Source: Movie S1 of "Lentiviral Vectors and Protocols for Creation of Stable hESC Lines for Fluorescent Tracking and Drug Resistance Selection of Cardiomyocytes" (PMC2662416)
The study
The authors build lentiviral vectors and protocols to make human embryonic stem cell (hESC) lines, mainly from H9 cells, that carry fluorescent or drug-resistance markers. They then differentiate these lines, including into cardiomyocytes, and test how the markers and the cells behave.

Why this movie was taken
It is part of the description of the nuclear label. The hESCs carry PGK-H2BeGFP: the PGK promoter, intended to be active in all cell types, drives histone H2B fused to eGFP, which marks nuclei. The line was enriched by FACS for fluorescent cells, then differentiated as embryoid bodies in culture to obtain cardiomyocytes. The large greyscale panel is eGFP fluorescence (bright = H2BeGFP); the inset at lower left is a phase contrast brightfield image. There are 21 frames. Frame interval, total duration, day of differentiation and scale are not stated, and no clock or scale bar is visible.

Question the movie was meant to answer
After differentiation, how is the nuclear label distributed among the cells, and what movement, if any, does the culture show?

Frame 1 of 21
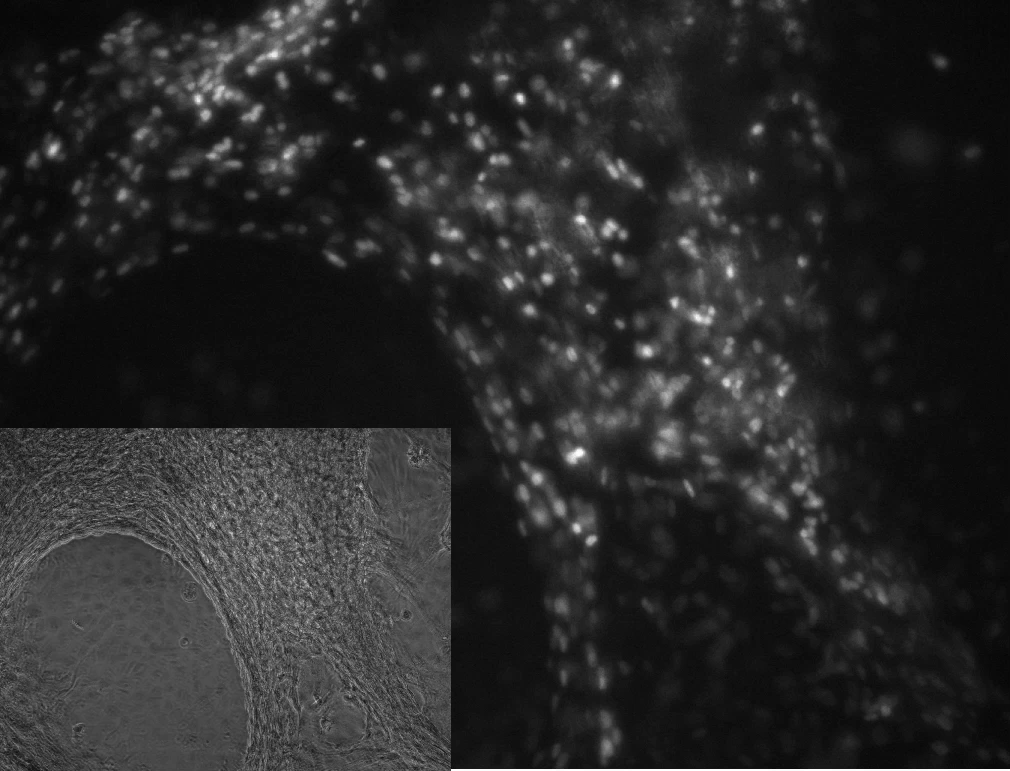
These are descendants of hESCs that have differentiated through embryoid bodies into a mixed culture, in which cardiomyocytes may be present. Each cell carrying an active PGK-H2BeGFP transgene builds the fusion histone into its chromatin, so its nucleus glows whatever its lineage. The label therefore tests whether the promoter stays on through differentiation, and the nuclei serve as position markers for tissue movement. In cardiomyocytes generally, spontaneous action potentials raise cytosolic calcium, sarcomeres shorten, and gap junctions spread the beat, so contraction would carry nuclei back and forth together, whereas migration would make them drift individually.

At this moment the cells form a thick, multilayered band arching around a thin, flat sheet. Bright nuclei crowd the band, some blurred because they lie at other depths. Along its inner margin and in the strands leading away, many nuclei are elongated parallel to the edge, suggesting cells aligned under tension. Phase contrast shows many flat cells inside the arch, yet only about a dozen faint, broad nuclei show in the part of the sheet that the inset leaves uncovered, with peaks about a tenth as bright as those in the band. Spreading and defocus explain some of this, but their total signal is also lower, by roughly three- to fivefold. Low PGK activity, silencing, or unlabelled cells surviving the sort could add to it; in another hESC line PGK-driven eGFP was lost from some cells during embryoid body differentiation [PMC2928720]. Brightness also varies within the band. One still frame cannot reveal beating, and this label cannot identify cardiomyocytes.

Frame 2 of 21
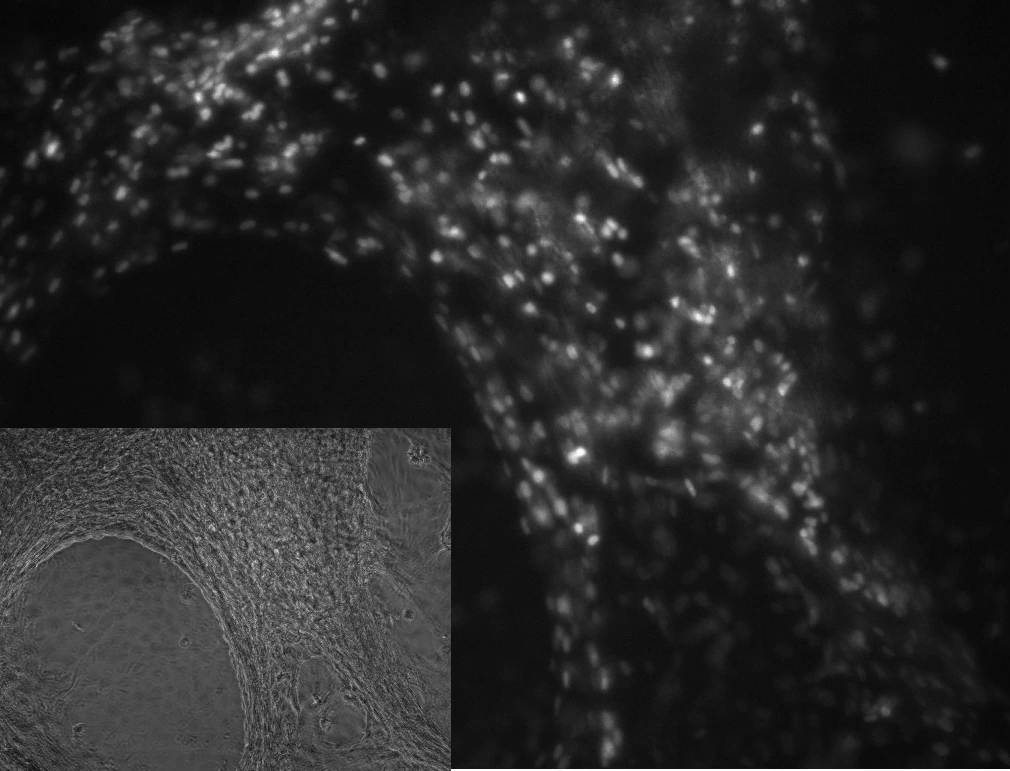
The whole arch is moving outward, away from the flat sheet, as one connected tissue. Nuclei keep their order while shifting by about a sixth of a nuclear length in the left shoulder and by a fifth to a quarter along the inner margin of the crown and right limb and in the strand that continues from it. Nuclei deeper in the right limb move less, those on its outer margin edge outward, and isolated nuclei beyond the band hardly move. This uneven displacement rules out stage drift and shows cells joined by junctions and matrix being carried by a local force, strongest next to the inner margin.

Independent migration would scatter neighbours in different directions, so a mechanical cause fits better: either cardiomyocytes are pulling the band outward, or stretched tissue is recoiling after an inward pull. In the phase-contrast inset the same band jerks inward over this step. The two channels therefore do not show the same moment, and were probably recorded separately, but both show tissue being carried in bulk. One step of the nuclei cannot separate contraction from relaxation. The label pattern is unchanged.

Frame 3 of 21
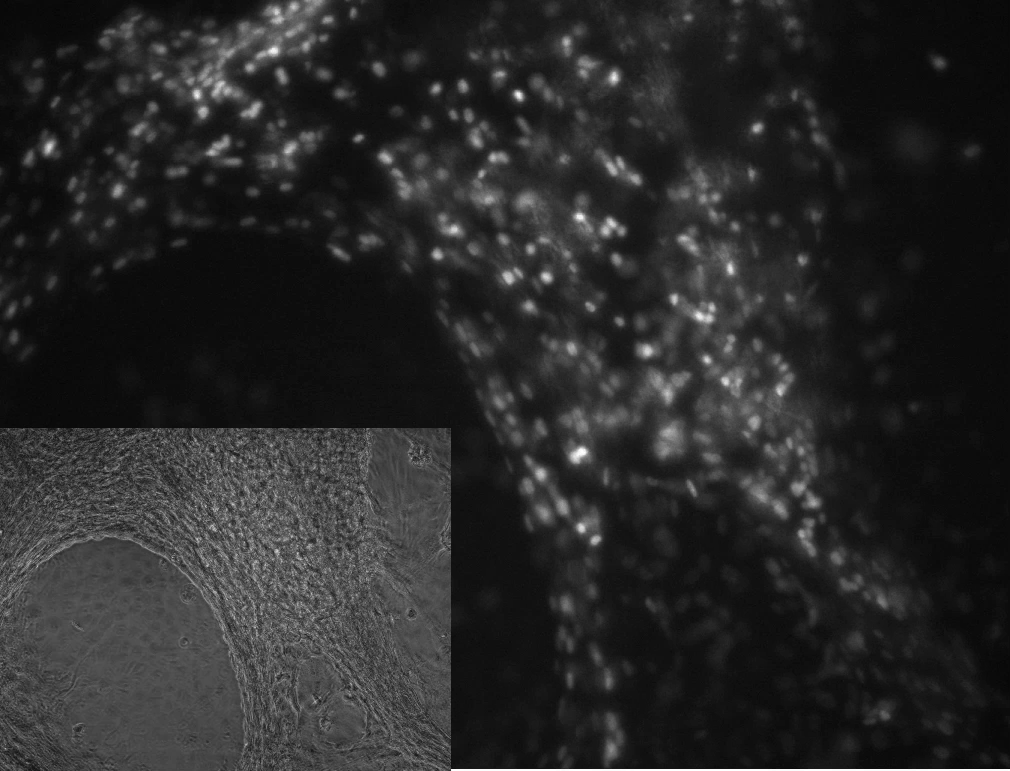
The outward movement is speeding up and involves the entire arch. Nuclei in the left shoulder shift by about a fifth of a nuclear length, and those along the inner margin of the crown and right limb and in the adjoining strand by a quarter or more, keeping their pairings and order. The tissue deforms rather than sliding as a block.

The right limb shows how. Its upper nuclei move up and those in its far strand move down, so the limb lengthens, while nuclei on its outer margin, which edged outward a step ago, now turn back and move inward, so it also narrows. Lengthening with narrowing is what a nearly incompressible tissue does when its cells stop shortening and are stretched back. Relaxation after a cardiomyocyte contraction is therefore the more likely reading, although slower traction by other cells is not yet excluded for the nuclei. The outer margin turned later than the inner one, suggesting that regions do not relax in exact synchrony. No consistent change in H2BeGFP signal accompanies the movement, and the nuclei act only as passive markers of it.

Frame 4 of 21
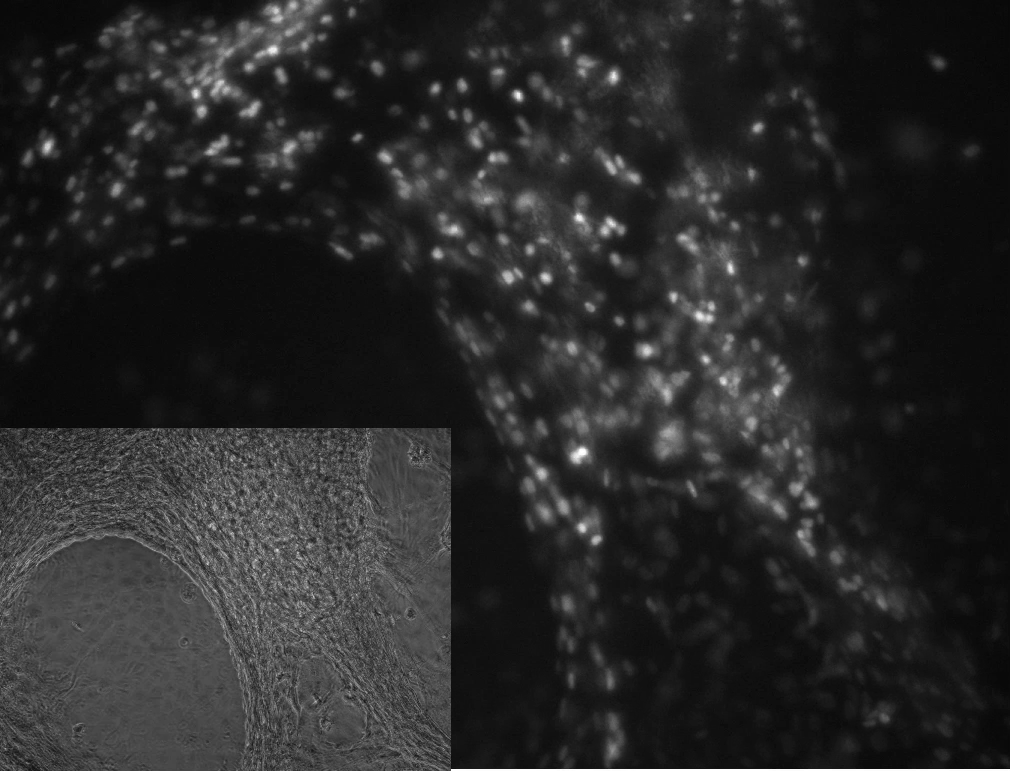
The recoil is slowing in most of the arch but still runs at full speed on the outer side of the right limb. Left-shoulder nuclei move outward by only about a tenth of a nuclear length, and those along the inner margin of the right limb and its strand by slightly less. Rounded and elongated nuclei alike travel together and keep their pairings. Along the lower outer margin of the right limb, nuclei shift inward, toward the middle of the limb, by about a sixth of a nuclear length, as much as in the last step.

The limb is thus still narrowing on its outer side after its inner side has nearly settled. Either cardiomyocytes there release later, or that side is passive tissue that follows with a delay. Movement that starts quickly and then tapers fits elastic recoil as cross-bridges detach better than steady non-muscle traction. In the phase-contrast inset the band, pulled inward earlier, has now turned outward, which is what a twitch would do. The H2BeGFP pattern is unchanged, so the label gives no sign that promoter activity is altering.

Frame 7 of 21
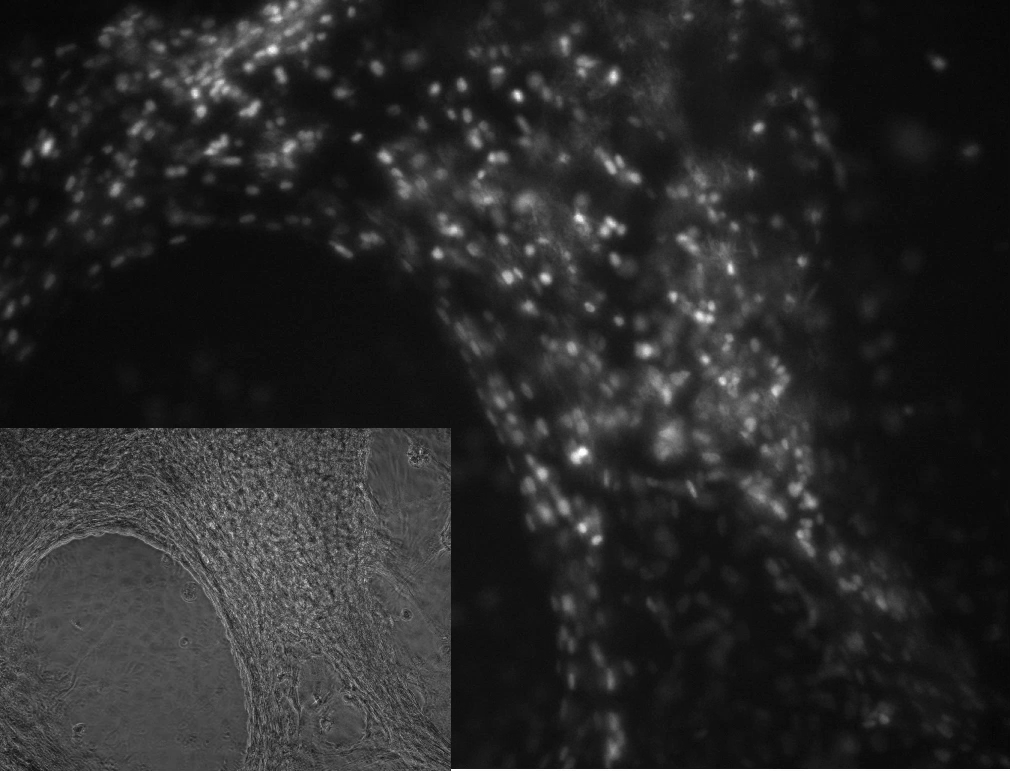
The arch is settling. Over three frame steps the left shoulder, including the elongated nuclei at its inner margin, gains only about a twentieth of a nuclear length of outward displacement, and it does not turn back. The outer margin of the right limb finishes its inward shift by a similar small amount, so the slight lag of that side is closing too. Since the first frame the left shoulder has moved outward by about half a nuclear length in all.

Fast movement followed by a long, shallow tail fits cardiomyocytes ending relaxation, with few cross-bridges left and elastic recoil running out as neighbours and matrix reach their resting length. In the phase-contrast inset the band has now also come back to where it began, completing an inward jerk and an outward return within a few frames. Migration or slow remodelling would not do that, so the tissue is very probably beating. The flat sheet visible there did not move with the band and seems firmly attached to the dish. The H2BeGFP distribution is unchanged.

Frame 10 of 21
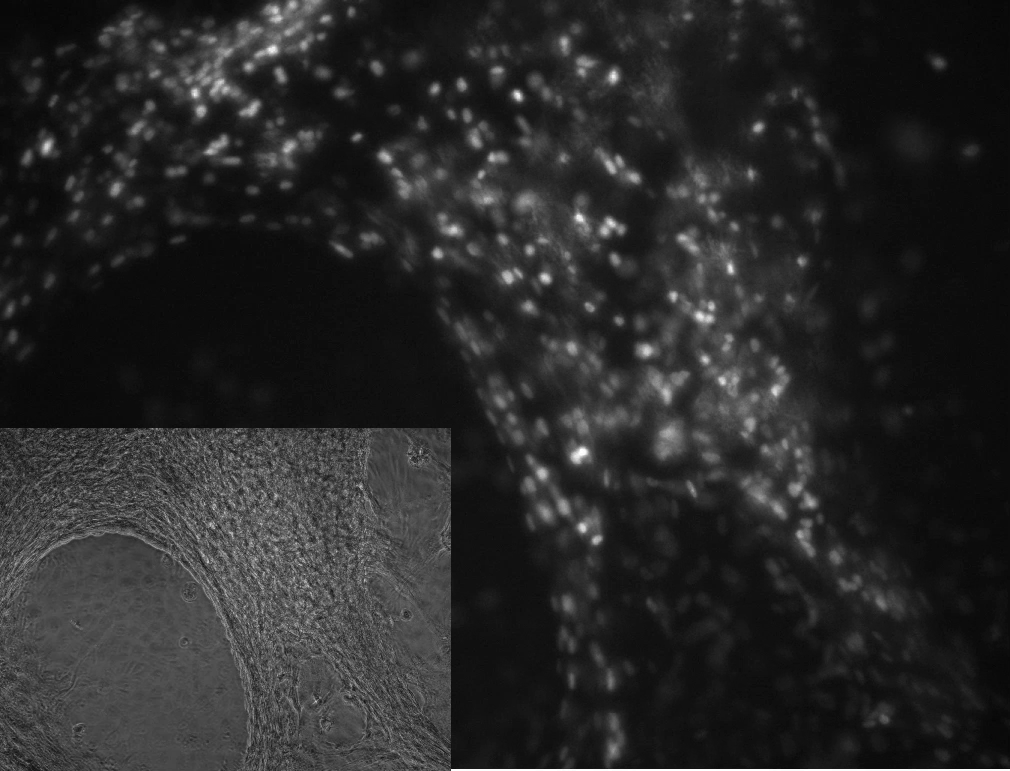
The tissue has come to rest. From frame 7 to frame 10, nuclei in the left shoulder, around the dense strand and through the right limb keep their positions and pairings, with no shift larger than about a hundredth of a nuclear length. The phase-contrast band is equally still. The outward movement has therefore stopped without reversing.

Movement that slows and then halts fits cardiomyocytes finishing relaxation, with calcium cleared from the cytosol, cross-bridges released and stretched neighbours recoiling to resting length. The movie would then have begun during a beat, and this would be the quiet interval between beats. A contraction held at its peak is unlikely, because stem-cell-derived cardiomyocytes generally stay contracted only briefly: a study of 13 single iPSC-derived cells measured 0 to 30 ms at the peak [PMC3984432]. An inward jerk of the nuclei followed by the same tapering outward return would confirm this order. The H2BeGFP pattern is unchanged.

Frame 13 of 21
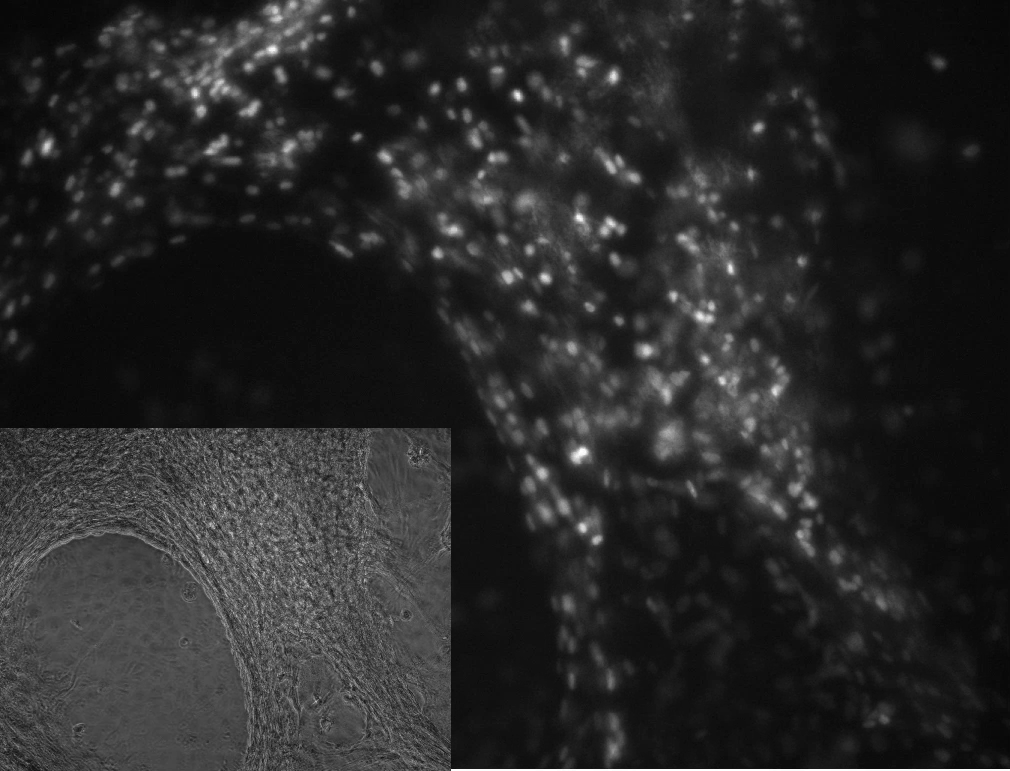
The tissue stays at rest: from frame 10 to frame 13, nuclei in the left shoulder, along the inner margin and through the right limb keep their positions, shapes and pairings, with no shift beyond frame-to-frame flicker. The pause has now lasted at least as long as the outward movement that preceded it, so a contraction held at its peak becomes less likely still, since cardiac twitches generally relax soon after peaking. A quiet interval between beats, with cardiomyocytes at low calcium and their neighbours at resting length, fits better.

The nuclei have so far shown only an outward return, without the pull that should precede it, so a second beat is needed to show that the movement repeats. The cells also show no individual migration over this interval, which would have been easy to see in tissue this still. The H2BeGFP pattern is steady, with the flat cells' nuclei still faint.

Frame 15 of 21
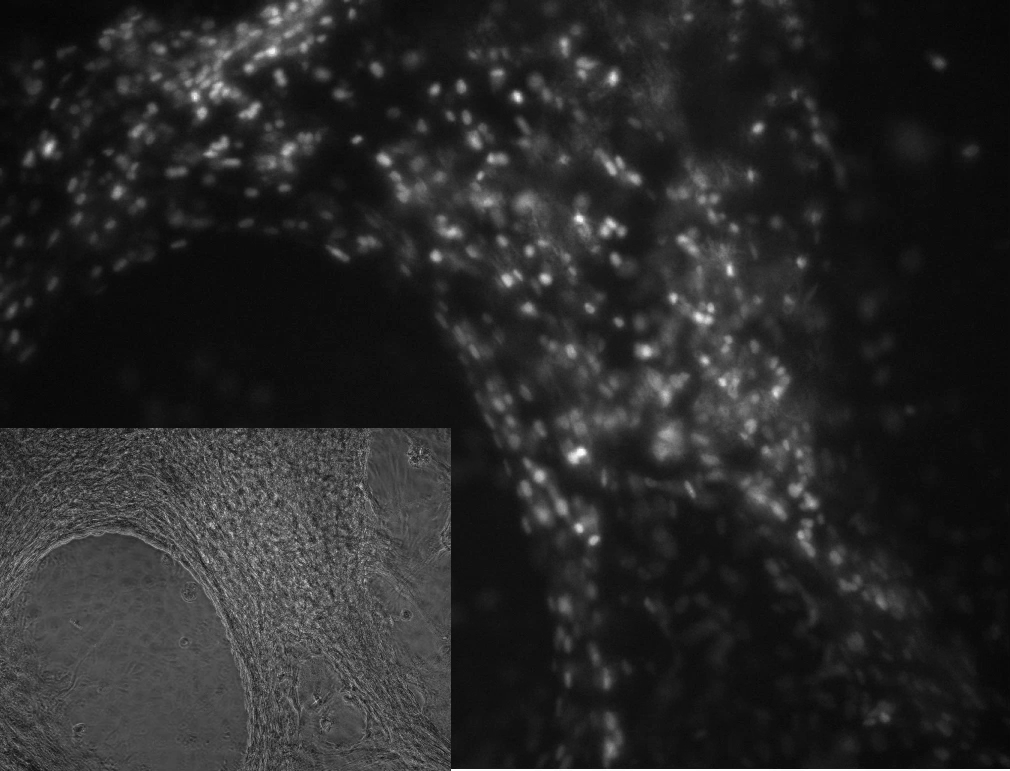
The tissue has begun to contract. After staying at rest through frame 14, the arch jumps toward the flat sheet in the single step to frame 15: by about a fifth of a nuclear length in the left shoulder, and by nearly a third along the inner margin of the crown and right limb and in the strand below it. The outer margin and far strand of the right limb move less than a tenth of a nuclear length, and isolated nuclei beyond the band stay put. These converging, unequal movements rule out a stage shift and place the strongest early motion next to the inner margin. In one place two overlapping nuclei separate by about a tenth of a nuclear length, probably because cell layers slide or deform by different amounts.

This abrupt reversal is the inward jerk predicted earlier. It fits coordinated cardiomyocyte shortening, with calcium activating sarcomeres and junctions and matrix dragging neighbouring nuclei along, and makes the earlier outward movement relaxation from a previous beat. The phase-contrast band is still at rest in this frame, again showing that the inset is out of step with the nuclei. Calcium is not measured, and H2BeGFP cannot show which cells generate the force.

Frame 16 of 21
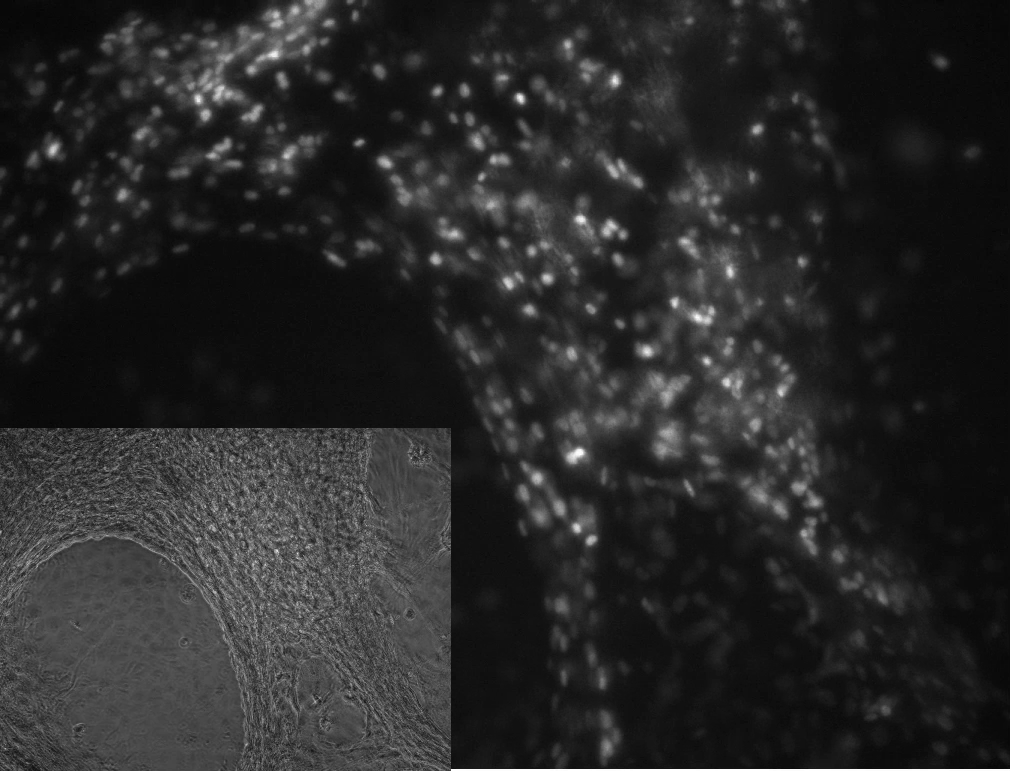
The contraction is still building and now takes in the outer side of the right limb. Left-shoulder nuclei move by about a third of a nuclear length, more than in the last step, and their path swings from straight toward the flat sheet to along the band toward the right limb. The inner margin of the right limb and its strand keep moving toward the sheet by another third.

The right limb deforms instead of following as a block. Its upper nuclei move down, its far strand moves up by about a third of a nuclear length, and its outer margin, almost still a step ago, bulges outward by as much. Since rest, much of the limb has shortened along its length by roughly 2 to 5% and widened by about 3 to 8%, as nearly incompressible tissue does when cells shorten along it. That makes active shortening in the limb probable, with the shoulder partly dragged toward it. The outer side joins late, through conduction delay or passive stretch. The arch now sits almost exactly where it was in frame 1, so the movie opened near the peak of a previous, nearly identical contraction. The phase-contrast band also jerks inward, one frame after the nuclei began. H2BeGFP distribution is unchanged.

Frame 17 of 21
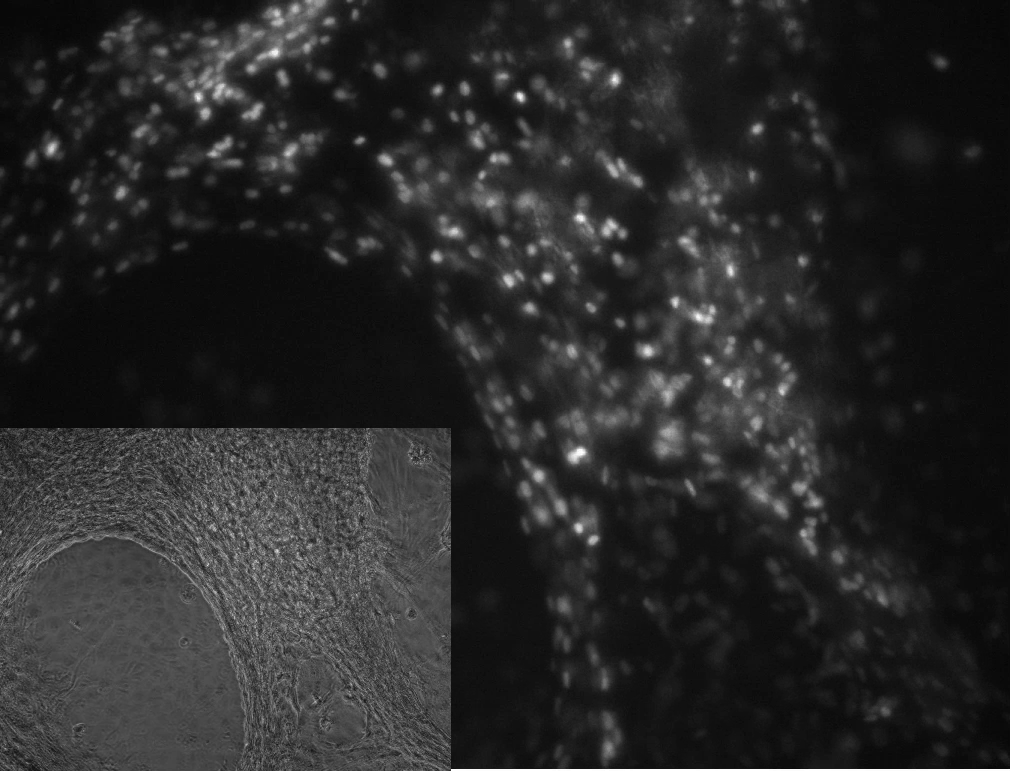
Most of the contraction has passed its peak and the tissue is starting to relax. Left-shoulder nuclei move back outward together by about a sixth of a nuclear length, with their pairings intact. The inner margin of the crown and right limb and the strand below it recoil faster, by a fifth to a quarter, while upper right-limb nuclei shift up by less than a tenth. The region that was pulled in earliest is therefore also the first to let go.

The outer margin of the right limb is still moving slightly outward, so its bulge peaks a frame later than the rest. A lag in both pull and release suggests that activation spreads across the limb or that its outer side follows passively with a viscoelastic delay. An inward pull over two steps followed at once by recoil is hard to explain by migration or slow remodelling, and fits a cardiomyocyte twitch. Underneath, calcium is probably leaving the cytosol, cross-bridges are detaching, and stretched matrix and neighbouring cells are pulling the nuclei back. Nearly three quarters of the displacement remains. H2BeGFP distribution is unchanged.

